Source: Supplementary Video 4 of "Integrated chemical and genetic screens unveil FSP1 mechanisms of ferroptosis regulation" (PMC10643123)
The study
The authors use mutagenesis and compound screens to study FSP1, an enzyme that reduces quinones and protects cells from ferroptosis (death by iron-dependent lipid peroxidation), and to study small molecules directed at it.

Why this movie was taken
It belongs to a set filming cells given the small molecule viFSP1, with or without liproxstatin-1 (Lip-1), a known ferroptosis inhibitor. The cells are Pfa1 mouse embryonic fibroblasts lacking Gpx4 and stably expressing wild-type mouse FSP1. Here they were pretreated with 0.5 µM Lip-1 for 15 min before recording; viFSP1 (10 µM final) was added after one image had been recorded. Single greyscale panel, Nanolive 3D Cell Explorer (label-free; brightness reflects refractive index, no fluorescent marker), 37 °C, 5% CO2. One image every 5 min; the printed clock (read as h:min) runs 00:00 to 06:30. The scale bar length is not stated. Done once.

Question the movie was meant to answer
How do the shape, movement and integrity of these cells behave over about 6.5 h with both compounds present?

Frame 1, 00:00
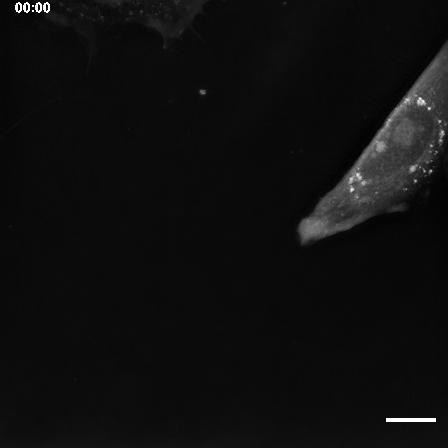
These fibroblasts lack Gpx4, the enzyme that normally reduces phospholipid hydroperoxides, so their membranes depend on the FSP1 they have been given. From other work, FSP1 uses NAD(P)H to reduce ubiquinone and vitamin K to forms that trap lipid radicals, and viFSP1 inhibits it. With both defences down, iron-driven lipid peroxidation should spread until the plasma membrane fails. Lip-1 traps those radicals itself, so if viFSP1 kills only by unleashing peroxidation, the cells here should stay intact. Damage despite Lip-1 would suggest another toxicity or incomplete protection.

This is the baseline: Lip-1 is present and viFSP1 has not yet been added. The main fibroblast is adherent and polarised, stretched taut along its long axis and ending in a blunt, dense tip that may be a trailing end or a retracted edge; one image cannot give its direction. Its membrane outline is smooth and unbroken, without the balloon-like swelling typical of ferroptosis. The nucleus is a large oval containing denser bodies, probably nucleoli, and highly refractive granules, probably lipid droplets with some lysosomes, cluster around it. A second, much flatter cell reaches in at the top, anchored by tapering points and fine retraction fibres or filopodia. Both cells look alive and spread.

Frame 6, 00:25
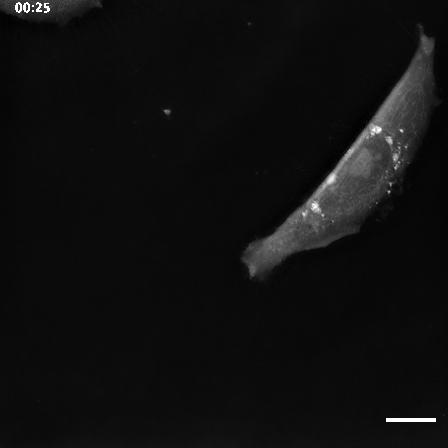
Both fibroblasts keep remodelling their edges after viFSP1 addition, and neither swells, bursts or loses its contents. The main cell's outline turns lumpy near its blunt end at 00:10, then smooths by 00:15, so these are probably reversible ruffles or small blebs made by the actin cortex rather than ferroptotic ballooning. Handling during drug addition could have contributed. Small flaps also form and withdraw along its broader flank.

The main cell is already crawling. Debris on the substrate shifts with it, so most of its apparent travel is field drift, which also brings its tapered far end into view. Relative to that debris, though, the blunt end advances about a third of a nuclear length and fans out while the nucleus follows by about a fifth, so the blunt end now looks like a leading edge rather than the trailing end suggested earlier. The nucleus stays sharply bounded, and the granules regroup around it.

The second cell pulls in its tapering points, leaving a smoother edge, probably through adhesion release and contraction. At 25 minutes, intact membranes fit Lip-1 protection but are too early to prove it.

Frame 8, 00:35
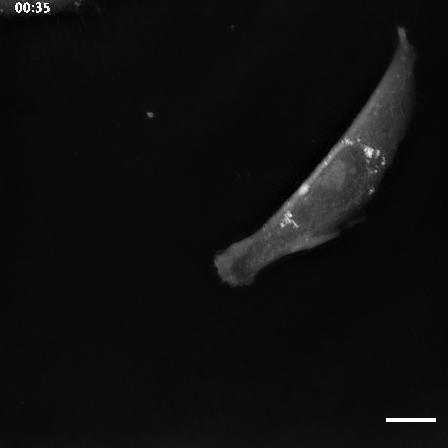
The main fibroblast keeps crawling, which requires working actin, adhesions and energy supply, so it shows no sign of ferroptotic failure 35 minutes into recording. Relative to debris on the substrate, its blunt end and nucleus advance together by a small fraction of a nuclear length, while the tapered far end stays nearly fixed. This supports the blunt end as the front: it spreads from a ragged edge into a rounded, ruffled fan, probably a lamellipodium driven by actin polymerisation. The tail loses a side corner and a lateral spike and narrows, probably as adhesions release and myosin contracts it.

Fine threads in the rear cytoplasm, probably mitochondria, remain elongated rather than fragmented. The refractive granules travel with the nucleus and gather more tightly behind it. A thin flap reshapes along the broad flank.

The second cell's visible edge withdraws slightly, but too little remains in view to judge its condition.

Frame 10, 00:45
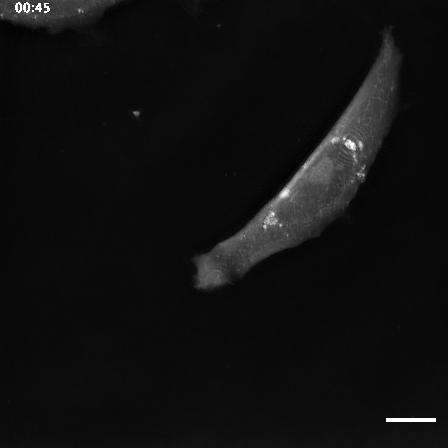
The main fibroblast is now pushing its front forward while the rest of the cell holds its place, so it stretches rather than crawls as a whole. Relative to the substrate debris, the front gains a short distance over ten minutes, but the nucleus and tail tip barely shift. This is probably actin-driven extension before the body is pulled along. By 00:40 the rounded fan has become a squarer edge with pointed corners, perhaps held by adhesions there. The flap along the broad flank has been withdrawn or absorbed by then.

Behind the nucleus, the refractive granules draw into a compact cluster, probably by transport along microtubules; the rings around it are diffraction, not new membranes. Clustering alone does not indicate damage, and the nucleus and plasma membrane remain intact.

The second cell has reversed its retreat: its ragged edge, with granules behind it, advances against the field drift. Both cells thus remain motile, without ferroptotic swelling, 45 minutes into recording.

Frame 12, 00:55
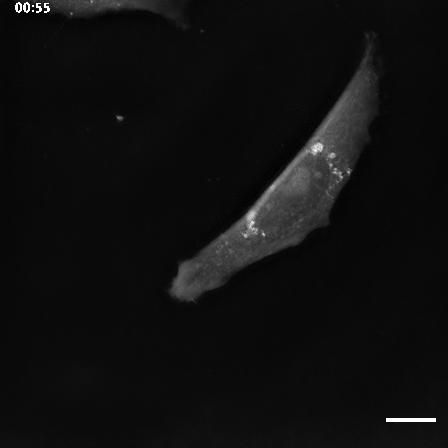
The main fibroblast is now bringing its body forward after the earlier stretch. Relative to the substrate debris, the nucleus advances a small fraction of its length while the tail tip stays fixed, and one corner of the front gains ground. Myosin contraction against front adhesions is the probable driver. The rear narrows into a longer tail, still held at its tip. A faint projection on the broad flank sharpens into a pointed corner that barely moves against the debris, perhaps pinned by an adhesion.

The granules stay mobile: the rear cluster splits by 00:50 into a compact clump and a trailing chain, while a dense body beside the nucleus moves forward to join the front group.

The second cell spreads a thin flap at 00:50, then by 00:55 its broad edge has withdrawn into a concave arc with a pointed arm, a shape suggesting tension between anchored points.

Neither visible outline balloons or breaks, so Lip-1 protection remains plausible, though a nearby viFSP1-only comparison is needed to judge it.

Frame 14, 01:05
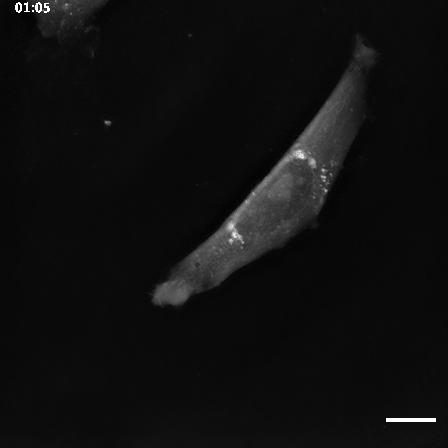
The main fibroblast keeps hauling its body forward against a tail that will not let go. Relative to the substrate debris, nucleus and front advance by a similar small amount while the tail tip holds. The tail end flares into a small dense fan, perhaps a brief protrusion, or cytoplasm bunching at an adhesion. The flank corner also stays put and fades to a nub as the body draws away, supporting an anchor there.

The front narrows by 01:00, then gathers into a dense, rounded lobe by 01:05, probably a thick ruffle folding back; a bleb is possible, but the rest of the cell does not swell. A small, dark, round spot behind it may be a fluid-filled vacuole, such as a macropinosome. The granule clumps travel with the nucleus, while the trailing chain loosens.

The second cell loses its pointed arm within five minutes, as if tension outlasted its adhesion, then pushes out a ragged lobe beside faint wisps, probably retraction fibres or thin lamella. Too little is visible to exclude damage there.

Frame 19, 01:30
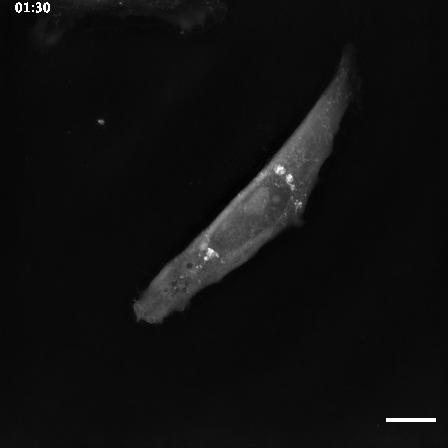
The main fibroblast keeps crawling, with body and front now moving together: relative to the substrate debris, the nucleus gains about a quarter of its length and the front a similar distance. The tail loses its dense fan by 01:15, then mostly holds as a thin strand, its tip slipping forward only slightly. Its flank corner lags as the nucleus passes, consistent with a lasting anchor.

The front's dense lobe opens by 01:20 into a spiky fan, rounds into a knob at 01:25 and flattens to a ruffled edge at 01:30. This reversibility fits cycles of ruffling or blebbing, not progressive ballooning. The dark vacuole persists, and several smaller ones appear behind the front by 01:30. They are probably macropinosomes formed by ruffles, though swollen endosomes from drug stress are possible.

The rear granules consolidate into a few clumps along the nucleus. The second cell spreads back into view with a broad concave edge between two lobes. Visible membranes remain intact, still consistent with Lip-1 protection.

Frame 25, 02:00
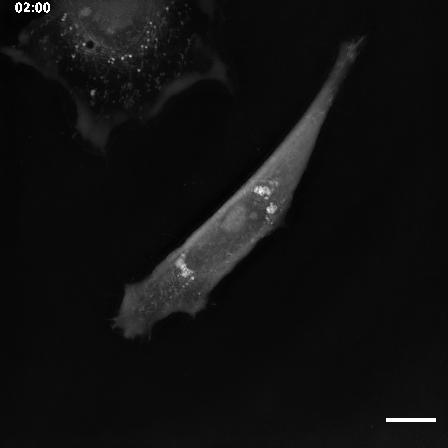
The second fibroblast is migrating fast, and enough of it now shows to answer the earlier doubt about its condition. Its nucleus is in view by 01:55, and by 02:00 granules scatter around it and its edge sweeps in concave arcs between broad corners, suggesting tension between adhesions. It shows no swelling, though one dark vacuole sits near its nucleus. As its edge reaches the debris used as a landmark, the particle appears to be carried toward that nucleus between 01:55 and 02:00, while fainter specks barely move. Probably it stuck to the membrane and rode rearward actin flow.

The main fibroblast's nucleus advances about another quarter-length while its tail thins and flares at an anchored tip. The front again balls into a dense knob at 01:50, then opens into a spiky, cornered lamella by 01:55, supporting reversible ruffling or blebbing. Its vacuoles become hard to find by 02:00, perhaps through shrinkage or fusion, or by leaving focus. Both cells' intact, motile state remains consistent with Lip-1 protection at two hours.

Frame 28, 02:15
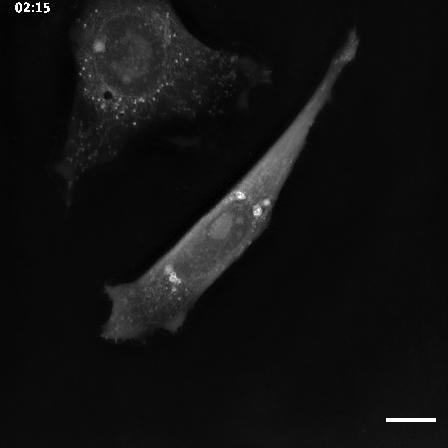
The second fibroblast is still hauling itself fast into the open space. Relative to the substrate, its nucleus moves more than half its own diameter, mostly by 02:05, so the cell surges and then slows. Its broad arcs give way to a narrow lobe, and by 02:15 it stretches between a thin, spiked arm and a broader arm reaching toward the main cell's tail without touching it. Old adhesions have probably released while new protrusions gained grip. The fully visible nucleus is sharply outlined, and the vacuole beside it does not enlarge.

The main fibroblast's body barely advances beyond drift, but its front rounds by 02:10 and then reopens as a concave edge between two corners. Its rear granules spread into an arc against the nucleus at 02:05 before regrouping, so clustering is reversible. The tail tip extends slightly backward by 02:05, then holds, so it is not only a passive anchor as earlier notes implied. Neither cell balloons or ruptures.

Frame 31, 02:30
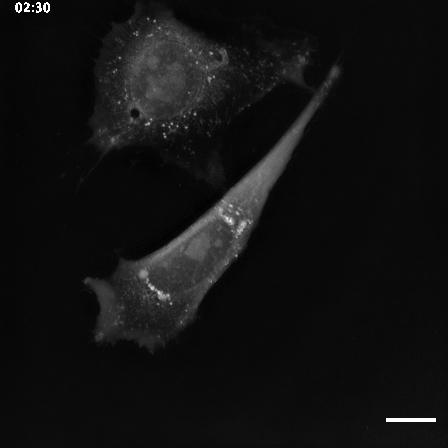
Both fibroblasts let go behind and surge forward. The main cell's body moves up: relative to fixed specks, its nucleus gains about two-fifths of its length between 02:15 and 02:30, outrunning the front, which broadens into a spiky, concave-edged fan. Over the same 15 minutes its tail loses its flare and its thick end withdraws about half a nuclear length, leaving a fine retraction fibre by 02:25. The long-held rear adhesion is probably failing, so stored myosin tension can pull nucleus and rear toward the front. Its granule clumps loosen into strings and scattered bodies.

Until 02:25 the second fibroblast's long arm still reaches away from the main cell. By 02:30 that arm has collapsed to thin strands, probably retraction fibres, and its nucleus has jumped about half its diameter toward the main cell's tail side, probably by the same release of tension. Its leading arm now appears to meet the main cell's tail, and a thin new lobe approaches that cell's flank.

Beside the second cell's nucleus, an elongated fold compacts into a ring around a dark centre, perhaps a dorsal ruffle closing into a macropinosome; the older vacuole shows no sustained growth. Neither cell balloons or ruptures.

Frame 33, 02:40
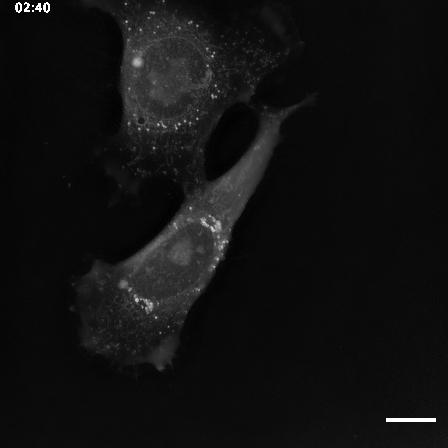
The second fibroblast has now met its neighbour at two places. Its thin lobe reaches the main cell's flank by 02:35 and broadens into a bridge by 02:40, while a finer arm near the tail appears to join too, leaving a bare gap between. Cadherin junctions form at such contacts in other fibroblasts; simple overlap is possible. Its nucleus gains about another third of its diameter toward the tail by 02:35, then stalls as the contacts form.

The main cell's tail keeps releasing: its thick cytoplasm withdraws about another half nuclear length beyond field drift, leaving a thin strand still anchored at its tip. This time the body barely advances, so stored tension probably shortens the rear, while the front's concave edge fills into a rounded lamella.

The second cell's ring unfolds into a loose fold, weakening the earlier macropinosome idea, and its vacuole shrinks. The dense round body beside its nucleus, in view since about 02:00, travels with it. It was already there while the captured particle still lay well out toward the edge, so it is not that particle; a large lipid droplet or lysosome is likelier. Neither cell balloons or ruptures.

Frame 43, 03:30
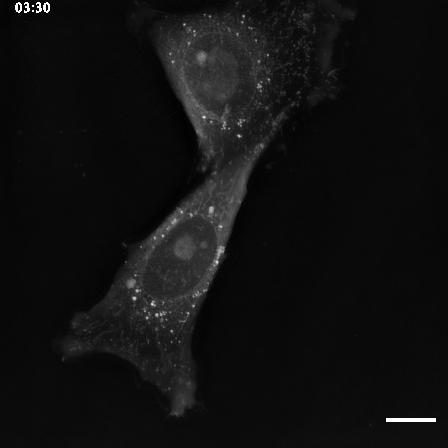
The second fibroblast keeps testing its neighbour rather than settling into a stable junction. By 02:50 its bridge has shrunk to a pointed arm. It then spreads a thin sheet, apparently overlapping the main cell's rear, by 03:05. Its nucleus follows by 03:15, but by 03:20 the sheet withdraws to a spiky fringe, probably retraction fibres. By 03:30 the nucleus has shifted back and sideways, with a broad lamella over or beside the main cell's tail. Contact inhibition of locomotion could explain these retreats, but this cell also cycled before contact.

The main fibroblast remodels its rounded front into two long arms with a deep concave edge between them, probably tension between adhesions. Its nucleus advances only slightly beyond field drift, so it mainly stretches. Its rear granule clumps disperse by 03:30, while thread-like mitochondria remain elongated.

The second cell's vacuole is no longer visible, while its dense body persists, now over the nucleus. At three and a half hours, neither cell balloons or ruptures, consistent with sustained Lip-1 protection.

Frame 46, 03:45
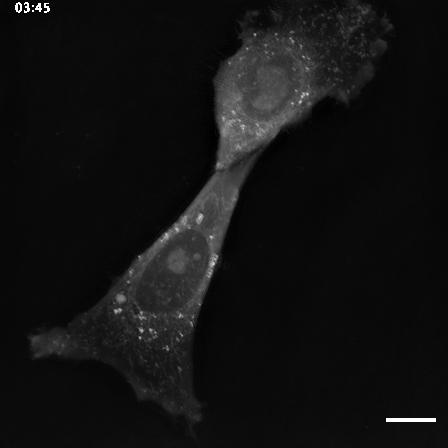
The second fibroblast now pulls away from its neighbour, turning its lamella withdrawal into a whole-cell retreat. It spreads a sheet along the main cell's tail by 03:35 and narrows it to a thick arm by 03:40. By 03:45 the arm has shortened to a point, and a sharp boundary separates the two cells, so the contact looks more like overlap than a lasting junction. Its nucleus shifts sideways in steps while its opposite side remains a ragged lamella, fitting contact inhibition of locomotion, though spontaneous cycling remains possible.

As its body gathers in, its cytoplasm grows more refractive and its nucleus narrows, probably because myosin contraction makes the cell thicker and less flattened. Early stress is possible, but it does not balloon. Its dense body disappears at 03:45, perhaps by leaving focus.

The main fibroblast's front arms spread apart and its nucleus follows by roughly a sixth of its length. Both membranes look intact, still compatible with Lip-1 protection.

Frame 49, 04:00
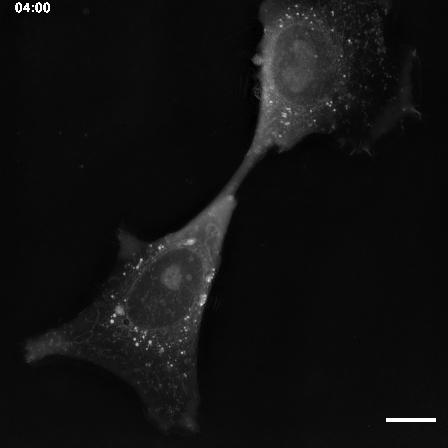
The two fibroblasts are now moving apart while still mechanically linked. The second cell's nucleus shifts more than half its width away from its neighbour and the main cell's nucleus advances about a fifth of its length the other way, with little field drift. Between them, the broad overlap thins by 03:55 to a neck and by 04:00 to a long, taut strand. It is probably mostly the main cell's tail, held by cell-cell adhesion or a substrate anchor beneath the second cell. This persistence tempers the earlier reading of simple overlap.

The second cell spreads a thin, spiky lamella on its far side. Its nucleus broadens and its cytoplasm becomes less refractive, consistent with reflattening and weakening the earlier stress idea. Small knobs on its retreating flank by 04:00 may be blebs or retraction remnants.

The main cell smooths its concave front and sprouts a flank flap, and one small dark vacuole sits near its nucleus. Neither cell balloons or ruptures at four hours.

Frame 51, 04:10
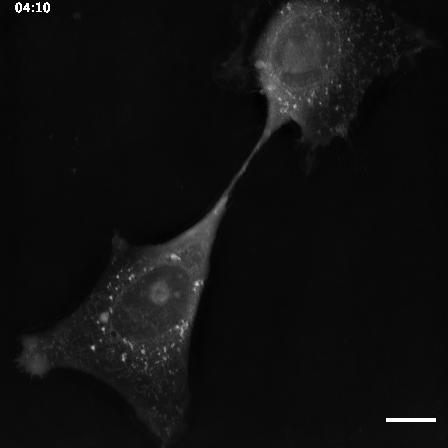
The two fibroblasts are stretching their link almost to a thread as they pull apart, yet it holds. Beyond field drift, the main cell's nucleus advances steadily by about an eighth of its length, while the second cell's retreats by about a third of its width, mostly after 04:05. At 04:05 the main cell's rear ends in a blunt step with the strand emerging beside it, while the strand tapers smoothly into the second cell. This suggests the strand is at least partly the second cell's trailing process, contrary to my earlier reading.

The second cell's broad lamella collapses by 04:10 into a pointed arm and ragged lobe, while faint protrusions appear on its opposite flank. Its flank knobs do not grow into balloons. A dark crescent crosses its nucleus, possibly a fold from compression.

The main cell's one front arm rounds into a spiky knob without clear net advance, probably ruffling, while the other narrows to a point. Both cells remain intact, consistent with continued Lip-1 protection.

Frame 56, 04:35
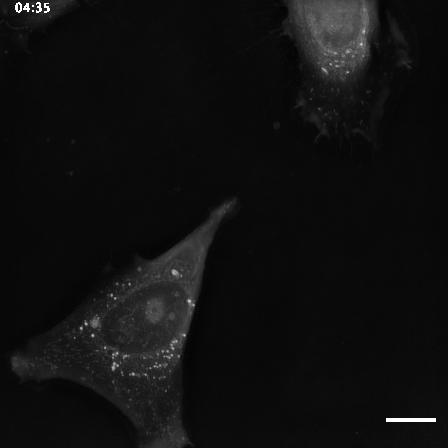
The link between the fibroblasts has parted, releasing tension that had built up as they pulled in opposite directions. By 04:15 the second cell's rear has become a smooth concave arc with fine threads beside it, and its nucleus has shifted away. The main cell's tail still ends near the earlier step, now as a small knob. This supports the strand belonging mostly to the second cell, which probably reeled it in after an adhesion failed. Both edges are sealed, so parting without visible rupture argues against fragile, peroxidised membranes.

The freed second cell does not simply run. Its nucleus wanders sideways, while a ragged, ruffled lamella spreads back toward the gap by 04:30. Its body narrows and grows more refractive by 04:35, probably through contraction and thickening.

The main cell's nucleus advances only about a seventh of its length, its tail still anchored, as one front arm broadens into a foot. A third cell's edge enters at 04:30. Neither original cell balloons, consistent with continued Lip-1 protection.

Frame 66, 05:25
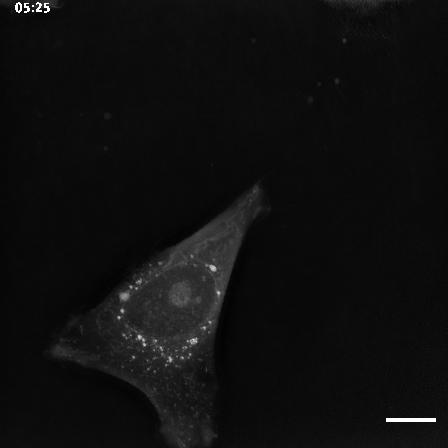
The main fibroblast is creeping on while its tail finally begins to give way. Relative to the substrate debris, its nucleus gains only about a seventh of its length in 50 minutes. The tail tip slips forward by a similar amount, ending in a small ragged fan with a faint wisp beyond it, so adhesions there are probably turning over gradually rather than snapping. Of the two front arms, the foot keeps extending, while the other makes no clear headway and thins from a knob to a ragged point. The cell is probably committing to the foot.

The second fibroblast changes state as it leaves. It draws back by 04:45 and sends a spiky lamella toward the gap again by 05:00. From 05:05 it pulls taut, loses its broad lamellae and grows steadily more refractive, tapering to a dense point by 05:20, as if contracting and rounding up. A field jump then accounts for much of its exit, but by 05:25 the point withdraws with no drift, leaving a faint cap at the edge. Strong contraction, mitotic rounding or early death could each explain this. Specks exposed behind it may be retraction remnants or debris it had covered.

The main cell's nucleus stays sharply bounded, thread-like mitochondria persist behind it, and no balloon forms, consistent with Lip-1 protection; the second cell's condition is now uncertain.

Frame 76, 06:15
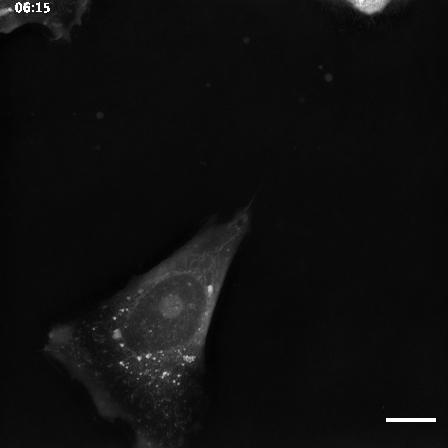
The main fibroblast is now pulling its rear in faster than its body advances. Relative to the substrate debris, its nucleus gains about an eighth of its length and its tail tip about twice that. The tail first draws in at 05:50, refills by 06:00, then withdraws further by 06:05–06:15, each time leaving fine retraction fibres, so rear adhesions are probably releasing and reforming while myosin shortens the cell.

At the front, the arm thought to be losing out cycles between fan, point and lobe without net advance. Small protrusions sprout from the concave edge by 06:00, and by 06:15 a thin lamella has filled much of that arc, so my idea that the cell was committing to the foot now looks premature. Its mitochondrial threads and sharp nucleus persist.

Another fibroblast repeatedly spreads and withdraws a ragged lamella at the field's edge. A rounded, highly refractive cap stays at the edge where the second cell withdrew, hardly moving against the debris, so it is probably that cell, still rounded almost an hour after it contracted. At 06:10 it briefly shows a small side lobe. It could be contracted, mitotic or dying, and too little shows to decide. Only the main cell clearly supports continued Lip-1 protection.

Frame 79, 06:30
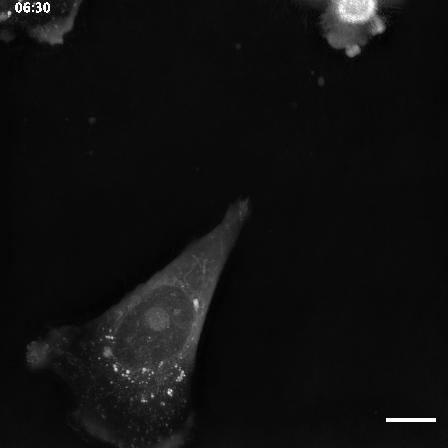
The main fibroblast keeps crawling at six and a half hours, but its tail release has partly reversed. Relative to the substrate debris, its nucleus gains about a ninth of its length. Meanwhile the tail tip re-extends backward by 06:20, roughly where the retraction fibre lay, then flares and narrows; residual adhesions probably guided new actin-driven protrusion.

Its disputed front arm withdraws to a point at 06:20, then re-extends into a knob farther forward by 06:30, so it now makes headway. The lamella within the concave edge also retracts before spreading again. Its sharp nucleus, thread-like mitochondria and intact outline fit sustained Lip-1 protection.

The rounded body, probably the second cell, is less reassuring. By 06:25 a pale skirt spreads from a dense round core, and by 06:30 the skirt is lobed and carries knob-like blebs. The core is only about two-thirds as wide as that cell's nucleus had been, so this is not simply a whole cell rounded for mitosis. A shrunken dying cell, apoptotic or ferroptotic, would fit, but so could a daughter cell respreading after division out of view. The recording therefore shows prolonged survival of the main cell, but cannot establish complete protection.

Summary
Gpx4-deficient fibroblasts rely on FSP1 to regenerate lipid-radical-trapping quinols (PMC9402432). viFSP1 should remove that defence, while Lip-1 traps the radicals directly. Here, the cells' motile machinery kept working. The main fibroblast, taut and bipolar at 00:00, extended its blunt front through reversible ruffles or small blebs and brought its nucleus forward against an anchored tail (to 02:00). The tail then gave way between 02:15 and 02:40, withdrawing about a nuclear length, as the nucleus surged by about two-fifths of its length (02:15–02:30). By 02:30 its front was a broad fan, and by 04:10 it had two arms. Its tail shortened and re-extended in late cycles (05:50–06:20), probably through adhesion turnover and actomyosin.

A second fibroblast surged into view from 01:55, touched the main cell's flank by 02:35, overlapped its rear by 03:05, then retreated. Their link thinned to a strand (04:00–04:10) and parted by 04:15 without visible rupture of either cell. From 05:05 the second cell contracted and grew more refractive, leaving only a cap at the field's edge by 05:25. At 06:30 the main cell was intact and crawling, with thread-like probable mitochondria, but a rounded body, probably the second cell, carried blebs.

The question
The movie answers partly. The main fibroblast, in view throughout, stayed motile and adherent for 6.5 h, with a sharp nucleus and no sustained ballooning or rupture (00:00, 02:30, 04:10, 06:30). The second cell also moved and kept an intact outline while well visible (about 01:55–05:15). The study's viFSP1-only movie of the mouse FSP1 cells looks very different: the better-visible of its two cells is studded with blebs and drawing in by 01:40, smooth and rounding by 03:20, and swollen into a pale balloon around a stark nucleus by 06:00, while the other blebs and rounds. Against that, the main cell's survival supports Lip-1 suppressing viFSP1-driven ferroptosis. Human and rat FSP1 cells given both compounds also stay spread and even divide, which argues against rapid, general viFSP1 toxicity. With so few cells, one recording each and no death marker, rare or later death remains possible, and the second cell's fate is unresolved.

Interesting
First, the main cell's refractive granules pack into clumps beside the nucleus by 01:05, then scatter by 03:30 and remain so at 04:10 and 06:30. The redistribution is clear; its cause is not. It could reflect altered organelle transport, spreading or a drug response. Lipid-droplet and lysosome dyes, with vehicle, Lip-1-only and microtubule-inhibitor controls, would test this.

Second, the cells separate through a long strand, and the second cell keeps moving after it parts (04:00–04:35). This could be contact inhibition of locomotion working against a temporary adhesion. I am moderately confident of the tension, but unsure of strand ownership and adhesion type. Differently labelled membranes, cadherin imaging and laser cutting would help.

Third, the rounded body at 06:15–06:30 has a small dense core, a pale skirt and blebs. A cap stays in place from 05:25, so I am fairly confident it is the second cell. Its fate is open: in the sister Lip-1 movies, cells round, divide and respread with pale skirts, but the core here looks smaller than a fresh daughter, and cells given viFSP1 alone also round and bleb before they swell. A wider, longer recording with DNA, membrane-permeability, caspase and lipid-peroxidation reporters would distinguish division, apoptosis and ferroptosis.

